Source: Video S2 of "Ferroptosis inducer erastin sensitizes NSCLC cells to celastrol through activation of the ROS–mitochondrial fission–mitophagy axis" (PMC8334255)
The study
The authors treat human non-small-cell lung cancer cell lines with two compounds, erastin (a small molecule that blocks cystine uptake and is known as a ferroptosis inducer) and celastrol (a plant triterpene), alone or together, and test how the cells respond.

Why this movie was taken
It is one of four movies of HCC827 cell morphology (no drug, erastin, celastrol, both); by its caption this is the erastin-only one. The file number alone does not confirm which of the four it is. The imaging appears to be the quantitative holographic phase microscopy described for the matching figure, with no fluorescent marker. The single panel is a tilted 3D view of the culture surface; colour shows cell height, from black (0 µm) through red to white (24 µm). The horizontal scale bar is 200 µm; because of the perspective, nearer cells look larger. There are 40 frames; no clock is printed and the frame interval is not given. Related experiments used 24 h of treatment; 2.5 µM erastin was chosen for follow-up work, but the movie's dose is not stated.

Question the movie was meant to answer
Does the shape, height or number of HCC827 cells change over time in erastin alone, and if so, how?

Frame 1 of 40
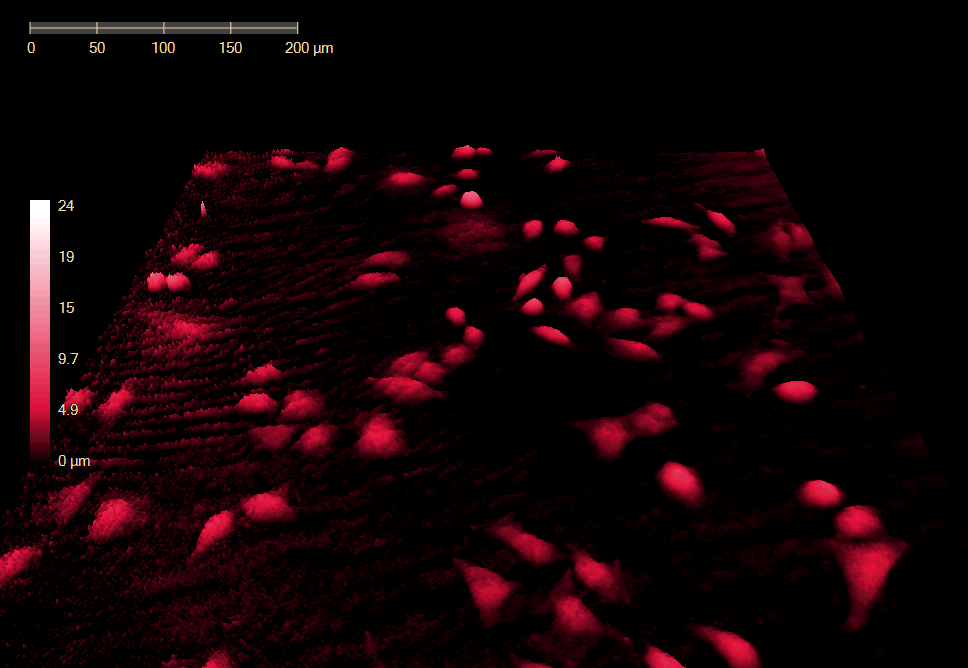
These HCC827 cells, a human lung adenocarcinoma line driven by mutant EGFR, are mostly attached and sparsely spread, a state in which each cell's shape reflects its grip on the substrate. Actin and focal adhesions normally hold such cells flat, and they round up to divide or when adhesion fails.

Erastin is known from other work to block system xc⁻, the SLC7A11-containing antiporter that exchanges glutamate for cystine. Cystine supplies cysteine for glutathione, which GPX4 uses to detoxify lipid peroxides. If this defence runs down, iron-driven lipid peroxidation can rupture the plasma membrane; the movie tests whether erastin alone takes these cells that far.

At this point many cells are polygonal or spindle-shaped, with thin tapered edges around a thicker centre that probably contains the nucleus, and most peak at only about 4–6 µm. Others are compact, smooth domes, a few of them taller; side-by-side pairs could be recent daughters, but rounding alone cannot separate mitosis, weak attachment and early injury. Some cells touch in small clusters, with ample bare surface between them. No widespread collapse or ballooning is evident. Height is inferred from optical phase, so a change in cell density could also alter it, and the time since drug addition is unknown.

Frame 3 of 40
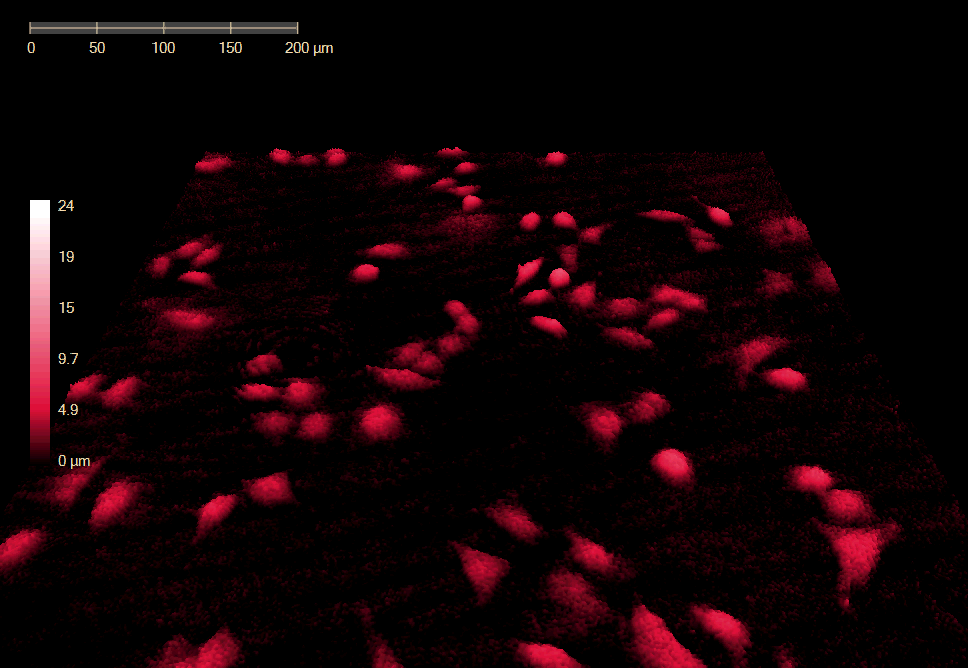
The HCC827 cells are still gripping and remodelling their contacts, and a few appear to be finishing division. The paired domes near the far left edge, only possible daughters before, lose height and draw apart into flatter cells by the next frame, then stay that way. This fits daughters rebuilding focal adhesions after mitosis better than weak attachment or injury. Farther back, a tall rounded cell drops in height and a second small cell appears beside it, so it has probably divided too, although chromosomes and the cleavage furrow are not resolved.

Change runs the other way in one elongated cell in the back half, which shortens into a compact dome and could be retracting, entering mitosis or losing adhesion. A near-edge cell spreads lower and broader. Most others keep their shape and neighbours, with no ballooning or general detachment. Any glutathione loss caused by erastin has therefore not visibly halted adhesion or, probably, division.

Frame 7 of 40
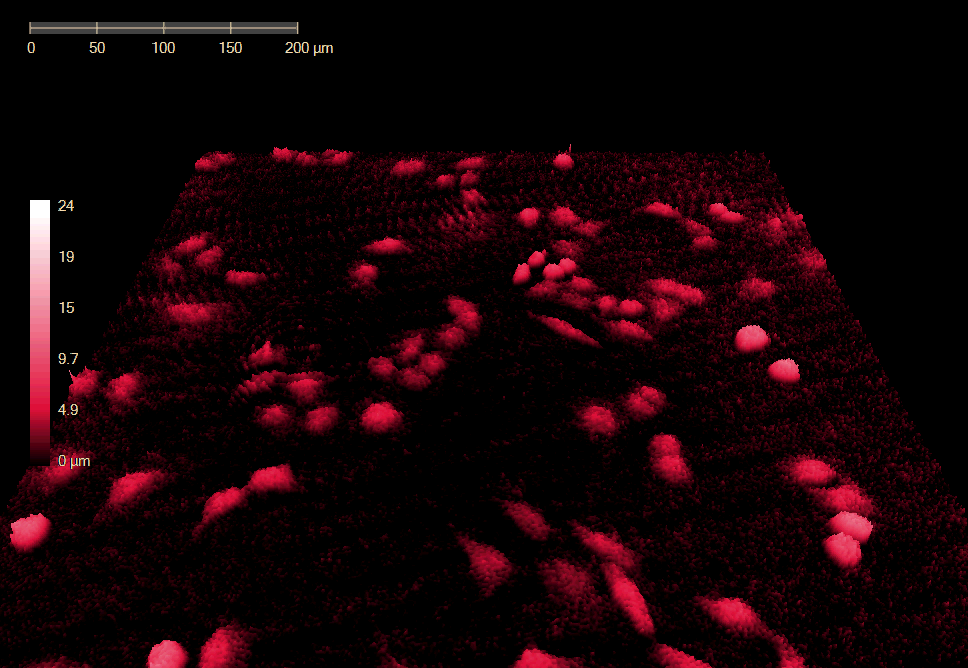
The HCC827 cells are still cycling, and several complete mitosis in this interval, which makes the earlier "probable" divisions more convincing. The dome in the nearer right half balls up taller, splits into two touching domes one frame later, then both flatten side by side. A low, elongated cell in the central cluster follows the same course. The broad triangular cell near the right edge stays spread, then retracts its arms, thickens and is replaced by two tall domes.

Toward the rear, two neighbours each become a touching pair within one frame, and these probable daughters stay tall, whereas another pair born beside them sinks at once. Re-adhesion therefore differs between cells a few micrometres apart.

In other adherent cells, this rounding comes from dismantled focal adhesions, a stiffened actomyosin cortex and osmotic swelling [PMC10104879]. Rounding followed by a pair and respreading argues against ferroptotic injury in the cells that flattened.

Two neighbours on the right, one at the left edge and one at the near edge have just rounded; mitotic entry is likely but not yet shown. With no widespread collapse or ballooning visible, any glutathione loss has not stopped division.

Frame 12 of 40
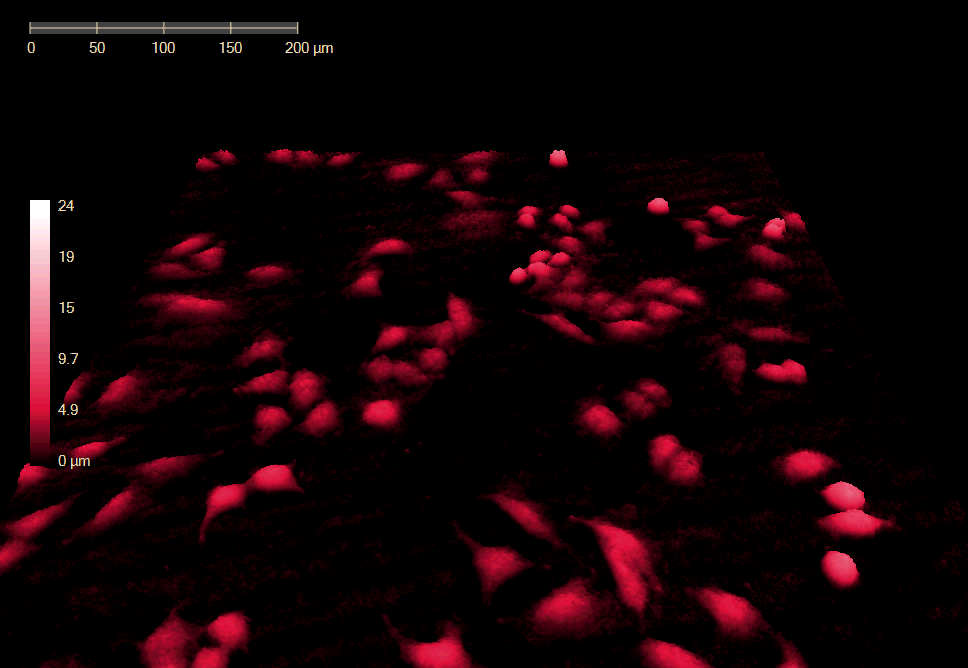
The HCC827 cells keep completing mitosis, and all four cells that had just rounded by frame 7 have now given two cells each, which supports mitotic entry rather than injury. Of the two on the right, one gives way within a frame to two low, spread cells, while the other becomes a two-lobed pair that stays joined. The left-edge dome yields two elongated cells. The near-edge dome drops within a frame into two low, touching cells, while its neighbour rounds and splits over the next two frames. A spread neighbour on the left passes through a paired stage before its daughters elongate.

Re-adhesion is uneven. Of the two tall domes near the right edge, probably sisters, one pulls out into a spindle at once; the other moves apart and is still round, about 10 µm tall, five frames later. That could be slow focal-adhesion rebuilding or early injury. The cell above them and two farther back have newly rounded, and the rear group stays domed.

Division is adding cells, without visible ballooning or collapse, so erastin's expected cystine block has not yet visibly become lethal.

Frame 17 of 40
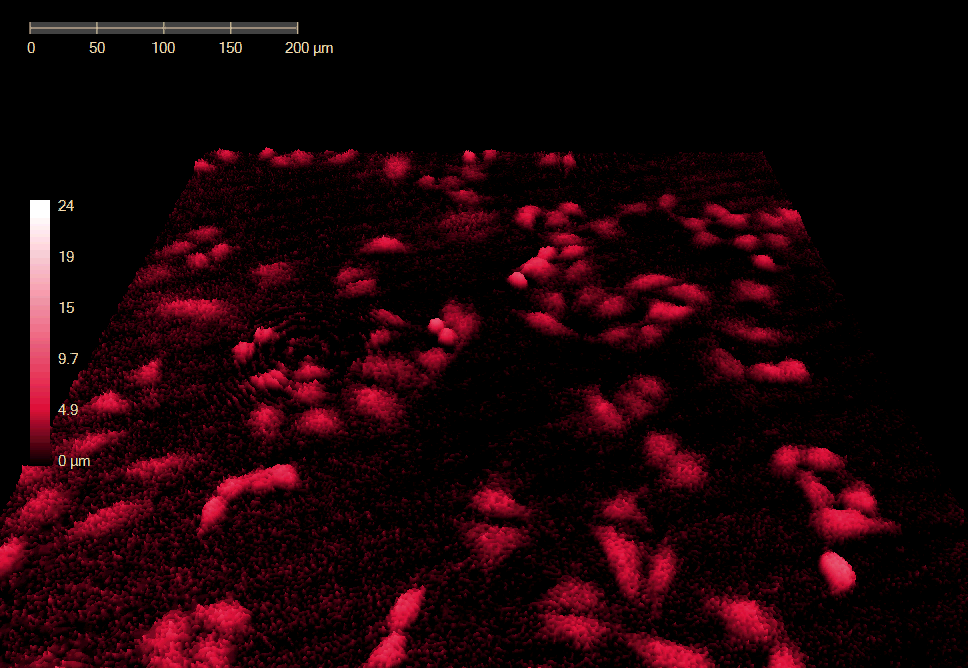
HCC827 cells are dividing at a brisk pace, and the culture is filling by proliferation. The three cells newly rounded in the last note have all split into pairs. Several spread cells now run the whole cycle: the broad cell near the front balls up, then splits into two low daughters one frame later. The elongated cell's close neighbour rounds to a tall dome and is replaced a frame later by two flatter cells on either side of it. One of the joined pair on the left divides too, leaving a chain of three.

If rounding lasts roughly an hour, as in many epithelial lines, a frame probably spans tens of minutes. Such quick re-adhesion implies that daughters keep intact membranes and working actin and integrins.

The slow sister near the right edge remains a tall, egg-shaped dome, now ten frames after its probable birth, so delayed spreading or injury stays unresolved. The lower, blurrier relief at this moment accompanies background noise and is not evidence of collapse. No ferroptotic ballooning is visible.

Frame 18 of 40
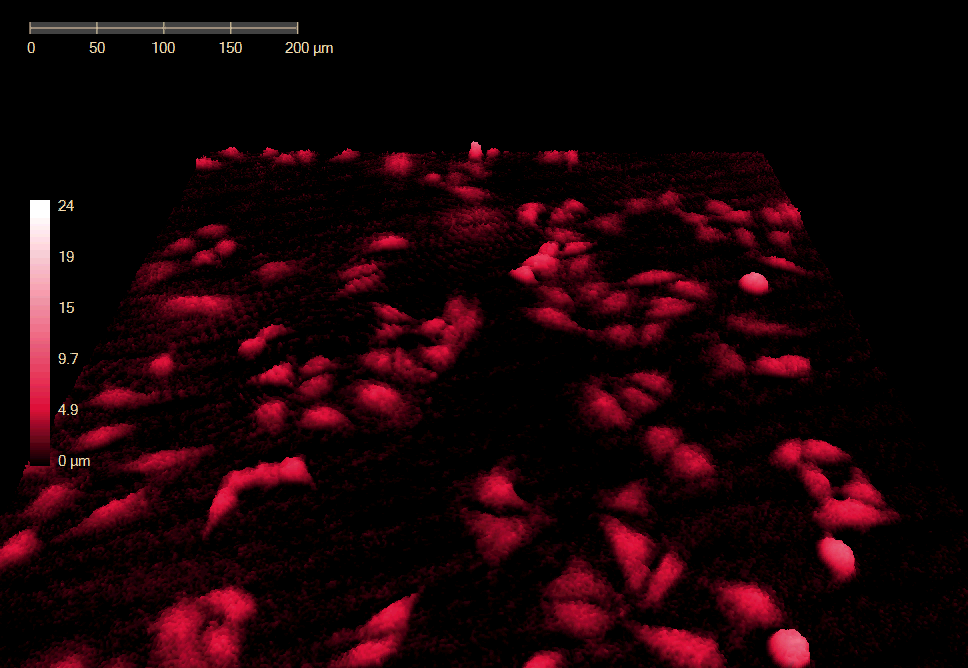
HCC827 cells are still entering and leaving mitosis, with both ends of the process visible in this single step. A flat cell at the back right and a low one at the near right edge have each become a tall, smooth dome, as expected when a cell releases its focal adhesions and tightens its actomyosin cortex; mitotic entry is likely, but only a following split would exclude detachment or injury. A cell at the far edge also rises sharply, though its outline is too small to interpret.

The two small touching domes beside the central cluster have meanwhile lost height and merged into the low relief of their neighbours, consistent with daughters re-adhering. The slow sister near the right edge remains domed and unspread, so its fate is still open.

Thin margins and cell-cell boundaries are distinct again, confirming that the previous blur was noise. No spread of ballooning or collapse indicates ferroptosis at this stage.

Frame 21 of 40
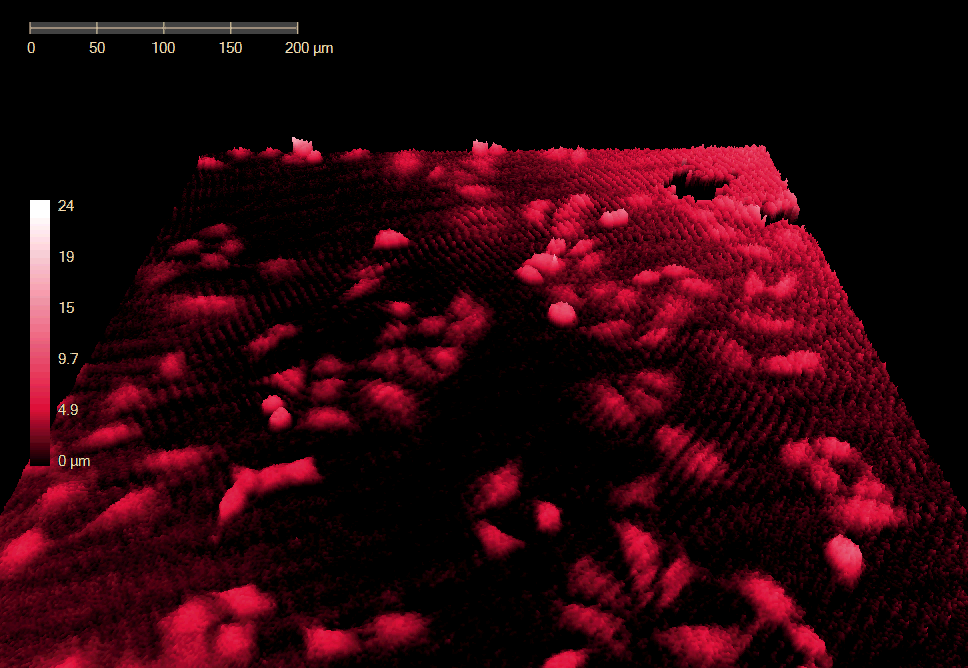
The HCC827 cells are still dividing and re-adhering quickly, and both domes left open at frame 18 have a clearer outcome. The one at the back right splits into two small cells, which then flatten into tapered shapes, so it was in mitosis rather than injured. The near-edge dome subsides into low, elongated relief, arguing against detachment, although its daughters are not cleanly resolved.

The lower cell of the central front pair runs the whole sequence in successive frames: spread, tall dome, two domes, then two lower, angular daughters. A rear-cluster cell goes from flat to paired in one step, so its rounding fell between frames. A left-hand cell rounds and becomes a touching pair. A newly rounded cell beside the rear cluster is probably entering mitosis.

The slow sister remains domed, about fourteen frames after its probable birth, yet intact. The raised, rippled back-right corner is phase background, not cell swelling. Erastin has not visibly blocked division or triggered widespread ferroptotic rupture.

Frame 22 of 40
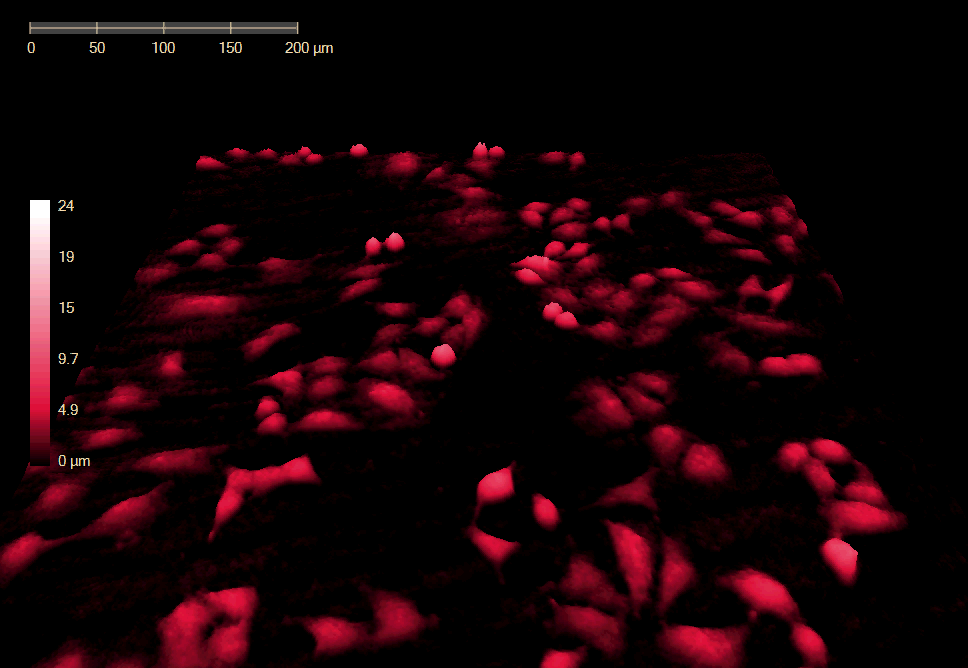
HCC827 cells are still passing through cytokinesis in step with the earlier tempo. The newly rounded cell beside the rear cluster has split into two touching domes, confirming it was in mitosis. A dome farther back and to the left has also become two, now slightly apart. In the central cluster, a low cell has risen into a smooth dome, so it is probably entering mitosis. At the central front, the upper cell has thickened from about 5 to 9 µm and pulled in, leaving a thin process stretched toward its neighbour; this is probably a retraction fibre of a cell rounding to divide.

Older daughters are re-adhering: the left-hand pair loses height, and the rear-cluster pair separates into lower cells, one with a tapered edge. The lower central-front daughter is angular with thin processes, consistent with integrin-anchored, actin-supported edges.

The slow sister remains tall but now looks wedge-shaped rather than egg-shaped, perhaps with a first anchored corner; this weakly favours delayed spreading over injury. With the background cleared, the back-right cells appear low, tapered and intact, with no visible ferroptotic swelling.

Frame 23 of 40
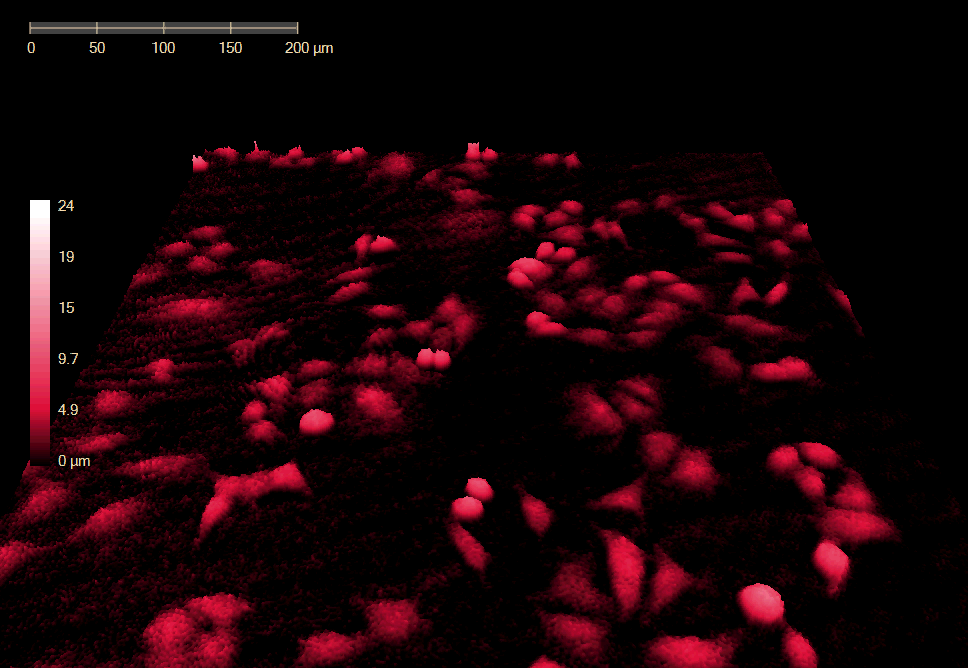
HCC827 cells keep entering and completing mitosis side by side. The central-cluster dome has split into two small touching domes, confirming it was in mitosis. The upper cell of the central front pair, already thickened and pulled in one frame earlier, has lost its process and become two domes, so rounding and cleavage took about two frames.

Two spread cells, one at the front of the left-centre cluster and one near the right front, have become tall domes and are probably entering mitosis, though splitting must confirm it.

Recent daughters are re-adhering: the pair beside the rear cluster is lower, with one cell stretching along the surface, and the far-left pair flattens. The slow sister, a little lower at about 8.5 µm, now tapers at its near end, again weakly favouring delayed spreading. The graininess on cells is background noise, not membrane blebbing; no ferroptotic ballooning is evident.

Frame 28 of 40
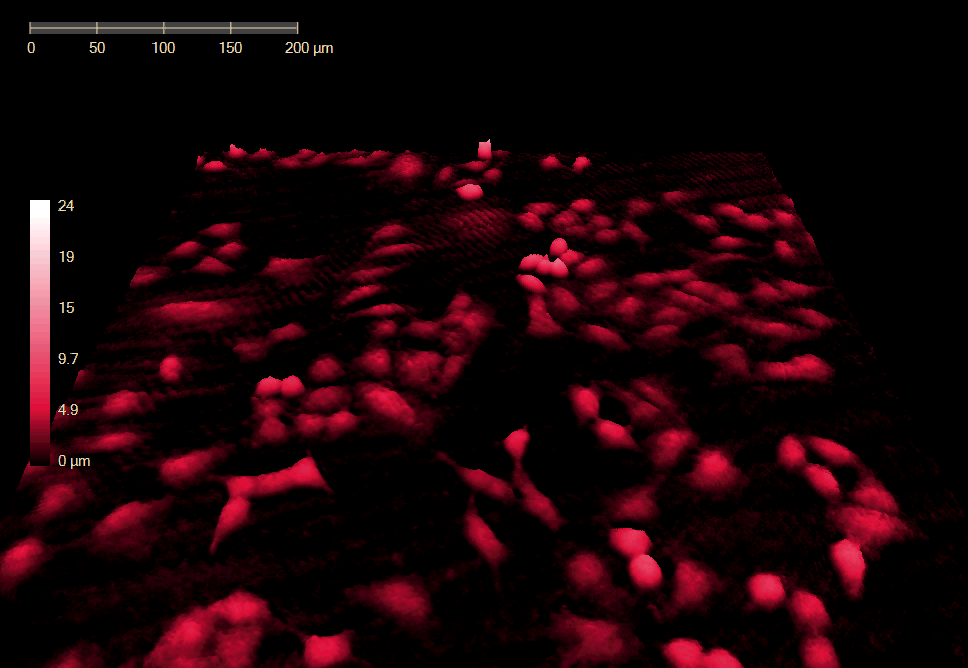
HCC827 cells are still proliferating, now in a burst of divisions. Both domes left open at frame 23 split within one frame, confirming mitosis, and their daughters lose height. Domes in the central and right-rear clusters also split, then flatten within a frame or two. The broad cell right of centre, the tapered cell near the front and a near-edge cell each go from spread to paired in one step, so rounding and cleavage can together take less than one frame interval. A left-cluster dome has just become two; one at the back has newly rounded.

The central front daughters stretch into spindles joined to a neighbour by thin processes, probably through actin-driven protrusion and new integrin adhesions. The slow sister is longer and more tapered, further favouring delayed spreading over injury.

A small rear group remains tall throughout; crowding, slow spreading or early injury could explain it. Elsewhere no ballooning or collapse is visible, so any erastin-induced glutathione loss remains tolerated.

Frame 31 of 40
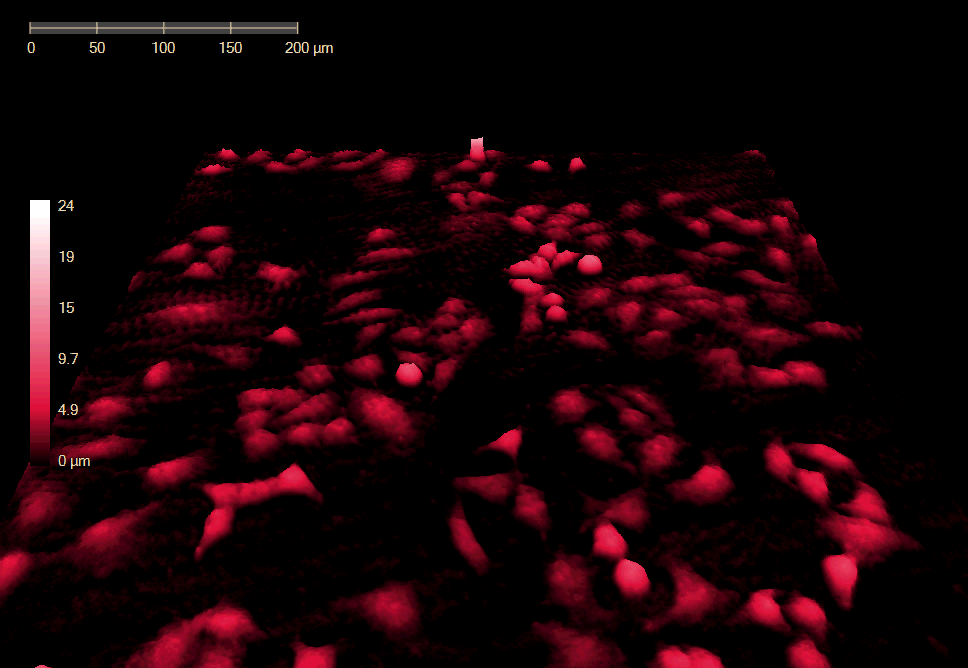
HCC827 cells are still dividing and re-adhering, with no sign that erastin has yet overcome their defences. The newly rounded cell at the back splits one frame later, confirming mitosis, and its daughters have flattened by now. Beside the tall rear group, a low cell balls up and becomes two touching domes in successive frames. A second cell next to that group and one in the central cluster have just rounded, so both are probably entering mitosis.

Recent daughters recover at different speeds. The left-cluster pair sinks into its neighbours' relief within a frame or two, and the pair right of centre broadens and thins, consistent with rebuilt integrin adhesions. The central front spindles shorten the process linking them and become more triangular, suggesting continuing protrusion and retraction. A touching pair near the front stays tall but angular, and the slow sister is now wedge-shaped with a pointed end; both look partly anchored, though early injury is not excluded.

The rear group is somewhat lower, favouring crowding or slow spreading over progressive swelling.

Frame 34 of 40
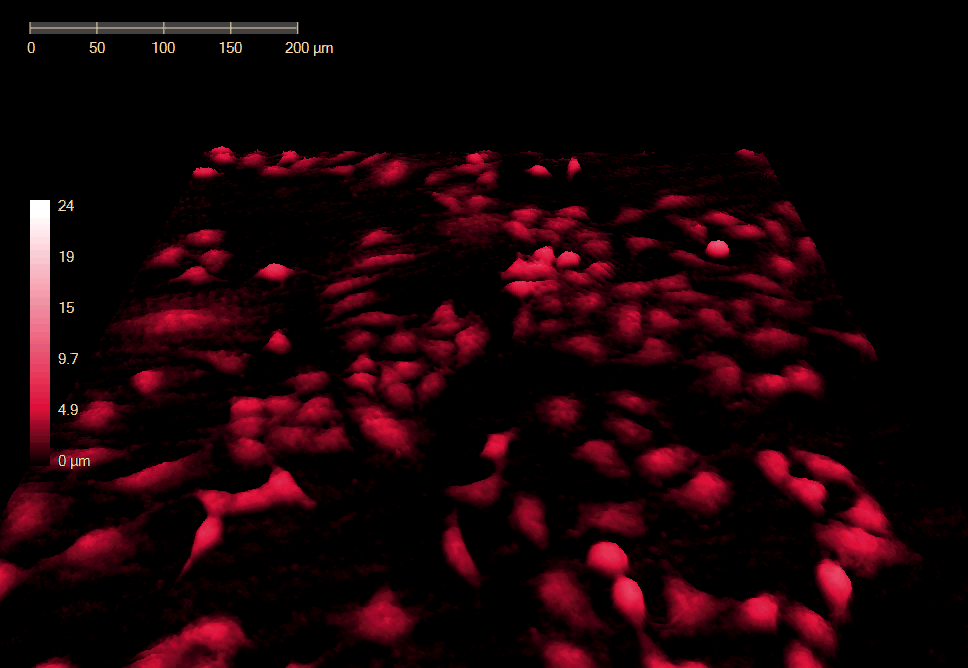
HCC827 cells keep dividing, and the central cluster gains two divisions in quick succession. Its rounded cell becomes two touching domes within a frame while a neighbour balls up; that neighbour is replaced by smaller cells one frame later, and all sink into the cluster's low relief. Beside the rear group, the touching pair flattens promptly, and the other rounded cell gives way within a frame to two low cells side by side, so it too has divided. Farther right, a cell has just rounded, probably entering mitosis.

A spread cell at the back left behaves differently. It draws in gradually, rising from about 5 to 7.5 µm over three frames with thin processes still attached, far slower than the one-frame rounding of dividing cells; slow retraction, weakening adhesion or early injury could explain it. A neighbour has also contracted into a low cone.

In the touching front pair, one cell tapers while the other becomes a smoother dome; renewed rounding, weak adhesion or early injury are all possible. The slow sister keeps its tapered end and a steady height near 8 µm, so it is still only partly spread. No ballooning or rupture spreads through the culture.

